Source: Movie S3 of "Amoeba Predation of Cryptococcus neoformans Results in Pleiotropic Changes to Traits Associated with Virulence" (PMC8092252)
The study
The authors co-culture the yeast Cryptococcus neoformans with the predatory amoeba Acanthamoeba castellanii on agar for weeks, pick surviving fungal colonies, and examine their cell shape, virulence-related traits and genomes. Some survivors grow as pseudohyphae, chains of elongated cells that remain attached.

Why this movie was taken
To follow nuclei in living pseudohyphae. The strain is H99 expressing GFP-tagged histone H2B (C1746), taken from a colony that survived amoeba co-culture. Cells were placed in minimal medium on a coverslip coated with the capsule-binding antibody 18B7 and kept at 30°C. Single panel: phase contrast (grey) shows cell outlines, GFP (green) marks nuclear chromatin. The methods state one image every 10 min for 24 h, with a 10× phase objective; this file has only 31 frames, so its frame interval and the period covered are uncertain. No clock or scale bar is visible in the first and last frames.

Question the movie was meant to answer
How do the number, position and shape of the nuclei in a pseudohypha and its buds behave over time?

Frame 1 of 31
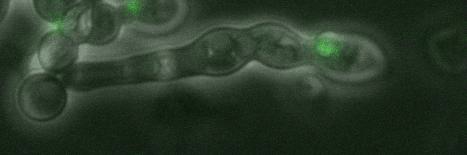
This pseudohypha is a chain of *Cryptococcus* cells that bud but fail to separate. Each cell would normally carry one haploid nucleus, and H2B-GFP, built into nucleosomes, reports where the chromatin lies and how compact it is. In ordinary yeast cells of this species the nucleus moves into the bud, begins dividing there, and one half returns to the mother [PMC11142667]. The movie tests whether that choreography survives when cells are elongated and stay joined. In other work, pseudohyphal survivors of amoebae carried mutations in the RAM pathway [PMC3464208]; this frame cannot show the cause here.

The chain has a long, narrow stalk and swollen compartments joined at constrictions, ending in an ovoid cell. That terminal cell holds one H2B-GFP mass near the neck joining it to its neighbour, about one and a half times as long as wide. It could be an interphase nucleus, one moving or dividing, or two overlapping nuclei; a still image cannot tell. A small projection beside this neck may be a young bud, with no chromatin visible in it. The older compartments show no clear nuclear signal: they may be anucleate or dead, or their nuclei may be dim or out of focus. Nearby cells also show H2B-GFP, so the reporter is not confined to this chain.

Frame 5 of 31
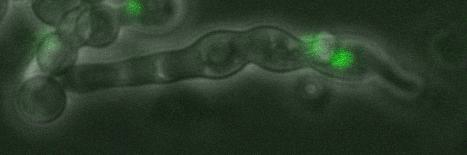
The terminal cell's nucleus has apparently divided, since the single H2B-GFP mass is replaced by two that persist to the current frame. The split falls between the first two images, so the spindle stage is not captured; two overlapping nuclei at the start remain possible. One mass lies at the neck toward the older neighbour, the other deeper in the terminal cell. This would fit the usual pattern of division in the daughter cell with one nucleus returning to the mother. However, the proximal mass first appears on or just outside the visible edge of the neck, so it may lie in another focal plane or even in another cell, and it has not clearly crossed into the neighbour.

Both masses start faint, then brighten, perhaps through refocusing or new histone synthesis. They also draw closer around a rounded body, probably a vacuole, without merging.

Meanwhile, the terminal cell's far pole tapers and steadily extends a narrow outgrowth, so polarized growth has resumed at the tip. No chromatin has entered it. The body beside the neck now looks rounder and separate, weakening my young-bud reading.

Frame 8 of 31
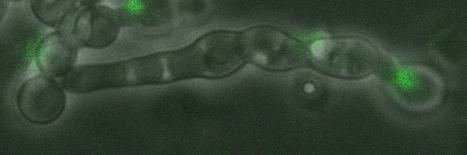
The terminal cell sends its whole distal nucleus into the outgrowth, which now looks like a bud with an elongated neck. The narrow projection first lengthens, then its end swells and rounds, suggesting a switch from tip-directed to more even wall growth. The nucleus stays compact inside the mother at first, then stretches into a teardrop pointing at the neck and, one image later, lies within the bud's base. The distal mother compartment is left without visible chromatin.

A leading point suggests pulling. In other work on *Cryptococcus*, cytoplasmic microtubules and cortical dynein promote migration to the bud before division [PMC6392335], so that probably operates here. No second mass appears on the mother side, so this is migration, not yet division. The softer, dimmer H2B signal could be early mitotic chromatin or defocus.

The signal at the older neck does not follow. Instead it fades to a diffuse patch on the neck's edge, well under half its strength at the previous note. It may be drifting out of focus, so it can no longer be staged with confidence; it may belong to the penultimate cell.

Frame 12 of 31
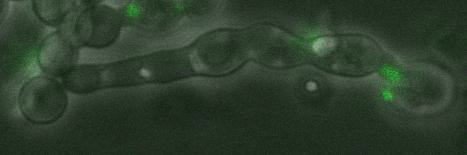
The nucleus at the bud's base has entered and probably just completed chromosome segregation. Its H2B-GFP stays broad and soft for two more images while the bud enlarges. It then collapses into one small, intense mass against the bud wall, consistent with condensed, metaphase-like chromatin, and its total signal falls by about two fifths. *Cryptococcus* opens its nuclear envelope transiently in mitosis [PMC6392335], so unbound H2B-GFP may be leaking out, though focus could contribute. In the current frame there are two masses: a smaller one still by the wall and a larger, softer one at the neck, toward the mother. Mitosis therefore starts on the bud side, and the neck-side daughter may be returning to the mother, though it has not yet re-entered. Their unequal sizes may reflect focus. The earlier soft signal was probably still uncondensed chromatin, not early mitosis.

A nearby cell runs the same sequence in step: its nucleus shifts sideways and compacts, then becomes two between the same two images, with one already back near the original site. The older-neck signal shows no split, but it is too diffuse to say whether that nucleus is out of phase. Shifting phase-bright inclusions in the stalk suggest its contents remain mobile.

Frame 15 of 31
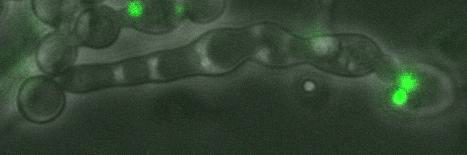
Both daughter nuclei linger on the bud side after division. The neck-side mass does not yet cross back; it moves deeper into the bud's base while its sister shifts the same way, and the gap between them closes until they touch, still as two lobes. The mother's distal part still shows no chromatin, so the bud looks binucleate for now. In the nearby cell, by contrast, one daughter already lay near the original site when the two first separated. Spindle disassembly, or microtubules drawing both nuclei together, could explain the approach; a later return remains possible.

Both masses brighten strongly and become rounder, their combined H2B-GFP rising more than threefold. The nearby cell's returned nucleus brightens about threefold over the same images, as expected if both cells, having divided together, now re-form nuclei and load new histone; refocusing could add to this. It is not a uniform exposure change, because the older-neck signal weakens. The bud barely enlarges.

In the stalk, bright bands shift and multiply between dark, rounded compartments, probably cytoplasm squeezed between large, rearranging vacuoles. No nuclei appear there.

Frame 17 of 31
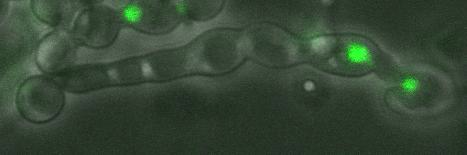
The mother reclaims one daughter nucleus, restoring one visible nucleus to each side of the neck. The larger mass in the bud's base stretches into a rod threading the neck, its leading end already inside the mother. One image later it has rounded up well within the formerly empty distal compartment, while its compact sister stays in the bud. There are two masses before and after, so this is migration rather than another division, and the binucleate bud was a transient state. Return of one half to the mother is the normal outcome in yeast cells of this species [PMC11142667].

The rod shape shows that the nucleus deforms to pass the narrow neck. Microtubules and motors pulling from the mother side probably drive it, though squeezing alone would also elongate it.

The sisters now part in H2B-GFP content. At the last note their totals were fairly similar; the bud's has since fallen by about a third to a half while the returned one has not fallen. The bud's mass also shrinks, so simple blurring is unlikely. Unequal histone uptake, a leaky nucleus or a change of focal plane could explain this, so DNA content cannot be inferred.

The older-neck signal remains dim and in place, while the stalk's vacuoles keep rearranging.

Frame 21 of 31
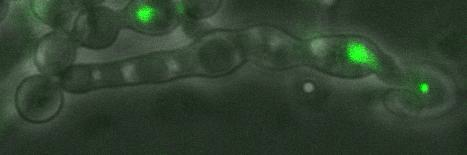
The two sister nuclei now diverge further. The bud's nucleus compacts, while the mother's stays large and then stretches toward the bud again. In the bud, the soft H2B-GFP mass contracts within one image into a small, intense point, which remains single and ends up deeper in the bud. This resembles the condensed chromatin before the last division, so mitotic entry is possible. However, it persists for four images without separating, and its total signal keeps falling, to well under half of its value when the sisters touched. A mitotic delay with leakage through an opened envelope, or abnormal, dying chromatin, would both fit. A rounded lobe beside the bud's base might be a new bud, but it overlaps too much to tell.

The mother's nucleus brightens and stays rounded, then in the current frame forms a teardrop aimed at the neck, as its predecessor did before the first migration. Budward pulling has probably resumed, although the bud already contains a nucleus; no crossing is visible yet. Its greater signal could reflect histone loading or DNA replication, which this reporter cannot distinguish.

The older-neck signal almost disappears, probably through defocus. In the penultimate compartment, the large vacuole loses its single rounded outline, suggesting fragmentation. The nearby cell pushes out a dark nub toward the stalk, probably a new bud.

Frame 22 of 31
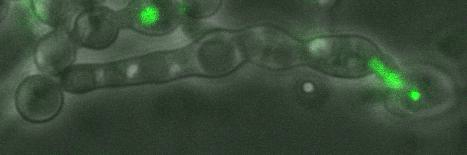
The mother's nucleus is now being drawn through the neck, confirming that the teardrop was the start of a second budward migration. Within one image its H2B-GFP changes from a broad mass into a rod, with the wider leading part in the neck toward the bud's base and a thinner tail still in the mother, whose interior is otherwise emptied of chromatin. The rod is continuous and soft rather than two condensed masses, so this looks like transport through a constriction; an anaphase spindle spanning the neck is less likely but not excluded. Dynein-driven pulling is again the probable force.

The bud's compact nucleus shifts toward the neck but stays single and separate, so mitosis is still unproven. If the mother's nucleus completes the crossing, the bud could again hold two. Alternatively, the rounded outline overlapping the bud's base could be a second bud and its real destination; this view cannot separate them.

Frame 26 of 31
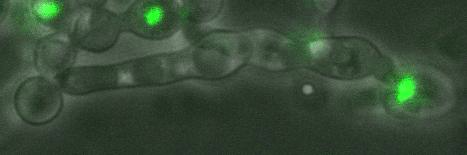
The mother's nucleus reaches the bud's base, its second budward crossing, leaving the distal mother compartment without visible chromatin again. Transit is uneven. The nucleus stays stretched through the neck for three images, even slipping slightly back toward the mother, then its leading end swells on the bud side while the tail thins, and one image later it has gathered into a single bright mass at the bud's base. That pattern suggests opposing pulls or a tight constriction, followed by rapid release; budward dynein pulling probably wins. The chromatin never separates along the neck, which argues against the rod being an anaphase spindle.

The bud's compact nucleus flickers in brightness without dividing and is no longer distinct. The new mass carries roughly as much H2B-GFP as the two nuclei together one image earlier, so the bud's nucleus most simply lies under, against or inside it; fusion is not shown, and one mass does not prove one nucleus. The mass now elongates across the neck axis toward the overlapping rounded lobe, keeping a second bud possible as its destination.

The nearby cell's nub has reached the chain and now probably lies over the stalk's swollen compartments, so some of the new outlines there belong to that bud rather than to rearranging vacuoles.

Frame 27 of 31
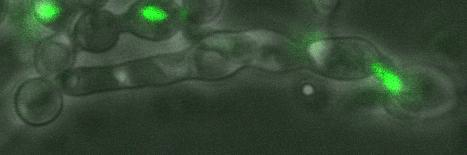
The nucleus at the bud's base is being drawn back toward the mother, so its second budward crossing was not a settled transfer. Within one image, the H2B-GFP mass changes from a broad body lying across the neck axis into a rod along it, with a thin end reaching into the mother and the thicker part still at the bud's base. The turn away from the overlapping lobe weakens the idea of a second bud as its destination.

Repeated passage in both directions suggests that microtubules and motors pull from both sides, with the balance now probably tipping motherward. An elongating anaphase spindle would also lie along this axis, but the chromatin is still continuous, without two separate masses. No distinct second nucleus stays behind in the bud, so the earlier compact one may be overlapped by, fused with or travelling with this mass, dispersed, or simply too dim to see. The older-neck signal remains weak and stationary.

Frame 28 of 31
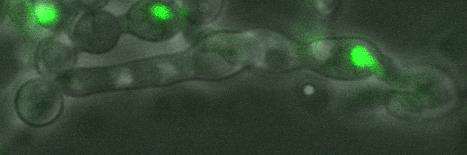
The nucleus is carried back into the mother, completing the retreat that began one image earlier. Its H2B-GFP mass now sits within the distal mother compartment, with the bulk rounded and brighter and only a thin, dim tail trailing into the neck. That teardrop mirrors the budward ones, so the pulling force now points motherward. The chromatin stays in one piece and no second mass remains on the bud side, so this was transit and not anaphase.

The bud now shows only diffuse haze and no compact chromatin. The haze matters: it still holds roughly half of the signal the bud had before the crossing, while the returning nucleus carries only about 15% more than before, less than its sister contained. Total H2B-GFP in the pair hardly changes. Whole-nucleus fusion is therefore not needed: the bud's chromatin may be out of focus, or its histone may have dispersed, with some perhaps taken up by the other nucleus. Partial joining is not excluded, and H2B signal is not DNA content.

With the chromatin gone from the bud's base, the overlapping rounded lobe is clearer and holds no compact nucleus, so it could still be a second bud or a vacuole. The older-neck signal stays weak and stationary.

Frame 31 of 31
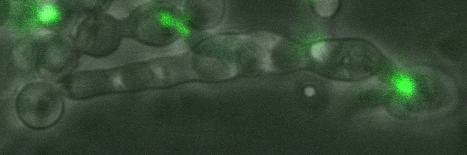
The nucleus reverses again and ends the movie in the bud, its third budward passage. Its H2B-GFP stretches from the mother into the neck, stays a rod for two images, then within one image gathers into a single rounded mass at the bud's base, leaving no visible chromatin in the distal mother compartment. The slow stretch and fast release match the previous budward crossing. The chromatin never splits, so this is shuttling and not anaphase. The tail I read as trailing from the retreat may have remained engaged in the neck, ready for this pull.

The nearby cell's nucleus also stretches into a rod, rounds up and stretches again, each time pointing at the base of the new bud that cell has probably laid over the stalk. The oscillation is thus not peculiar to this chain and seems tied to budding. Alternating microtubule and motor pulls probably drive it, perhaps during a delay before mitosis; neither is shown.

The bud's earlier nucleus has not reappeared separately, and a faint haze persists in the bud until the newcomer covers it. Fusion, dispersal, overlap or defocus remain possible, so one mass cannot establish ploidy. The rounded lobe at the bud's base has not visibly grown, which weakens the second-bud reading. The older-neck signal stays weak.

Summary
This *Cryptococcus* pseudohypha grows by budding from its terminal cell, while the older compartments stay attached and mostly show no chromatin. Times are frame numbers; at the stated 10 min per image the movie would span about 5 h, but the interval is uncertain.

Between frames 1 and 2 the terminal cell's single H2B-GFP mass apparently became two. One stayed on the edge of the older neck, where it faded, nearly vanished around frames 18–21 and returned weakly. By frame 8 the other had been drawn whole into a new bud. There it condensed, lost about two fifths of its signal and separated into two masses by frame 12, consistent with bud-side, semi-open mitosis. A nearby cell divided in the same interval. The sisters drew together by frame 15, and one threaded back into the mother by frame 17.

The bud's nucleus then shrank to a compact point (about frames 18–21) and kept losing signal while the mother's gained. The mother's nucleus crossed into the bud by frame 26, returned by frame 28 and was in the bud again at frame 31. Microtubules and dynein probably pull it, as in other *Cryptococcus* work [PMC6392335], but neither is labelled. Vacuoles in the stalk kept rearranging; from about frame 23 a neighbouring cell's bud probably overlies the swollen compartments.

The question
The movie answers partly. Nuclear position and shape are clear: nuclei round up within compartments, become teardrops or rods at necks, and shuttle between mother and bud (frames 7–8, 16–17, 21–31).

Number is clear only in part. Two masses appear after apparent divisions (frames 2, 12), the bud transiently holds both sisters (frames 12–15), and mother and bud then hold one each (frames 17–21). From frame 26 only one mass is distinct across that pair, with diffuse haze left in the bud (frames 28–30), so overlap, fusion, dispersal or defocus remain possible.

The two apparent divisions are about 10 images apart, yet no further one follows in the last 19 images. Wild-type yeast cells took about 6–7 min from nucleus at the neck to segregated nuclei in mother and bud [PMC11142667]; here that took about nine images, which is slow if the 10-min interval holds.

The movie does not establish ploidy, the nuclear content of older compartments, or whether shuttling is specific to pseudohyphae, because there is no yeast-form control.

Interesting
1. The nucleus reverses direction repeatedly across one neck without dividing, and a nearby cell's nucleus also stretches and rounds repeatedly toward its own probable new bud. This could reflect opposing motor pulls during a mitotic delay. I am confident of the movement, not the cause. Image tubulin and a spindle-pole marker, compare the parental strain, and perturb dynein or the spindle checkpoint.

2. The bud's compact nucleus is no longer distinct once its sister arrives. The merged mass holds about the signal of both, but afterward the returning nucleus carries only about 15% more than before, and roughly half the bud's signal remains as haze. That favours dispersal or defocus over whole-nucleus fusion; my confidence in fusion is low, and clipped pixels make the estimates rough. Use z-stacks, a nuclear-envelope marker, differently photoconverted sister nuclei and DNA quantification.

3. The sisters carry fairly similar H2B-GFP at frame 15, then the bud's falls to well under half while the mother's rises by about a third to two fifths by frame 21. Unequal nuclear re-formation, histone moving between nuclei, or damage to one sister could explain it. My confidence is moderate for the divergence and low for its cause. Combine H2B with replication, envelope, kinetochore and viability markers across many chains.

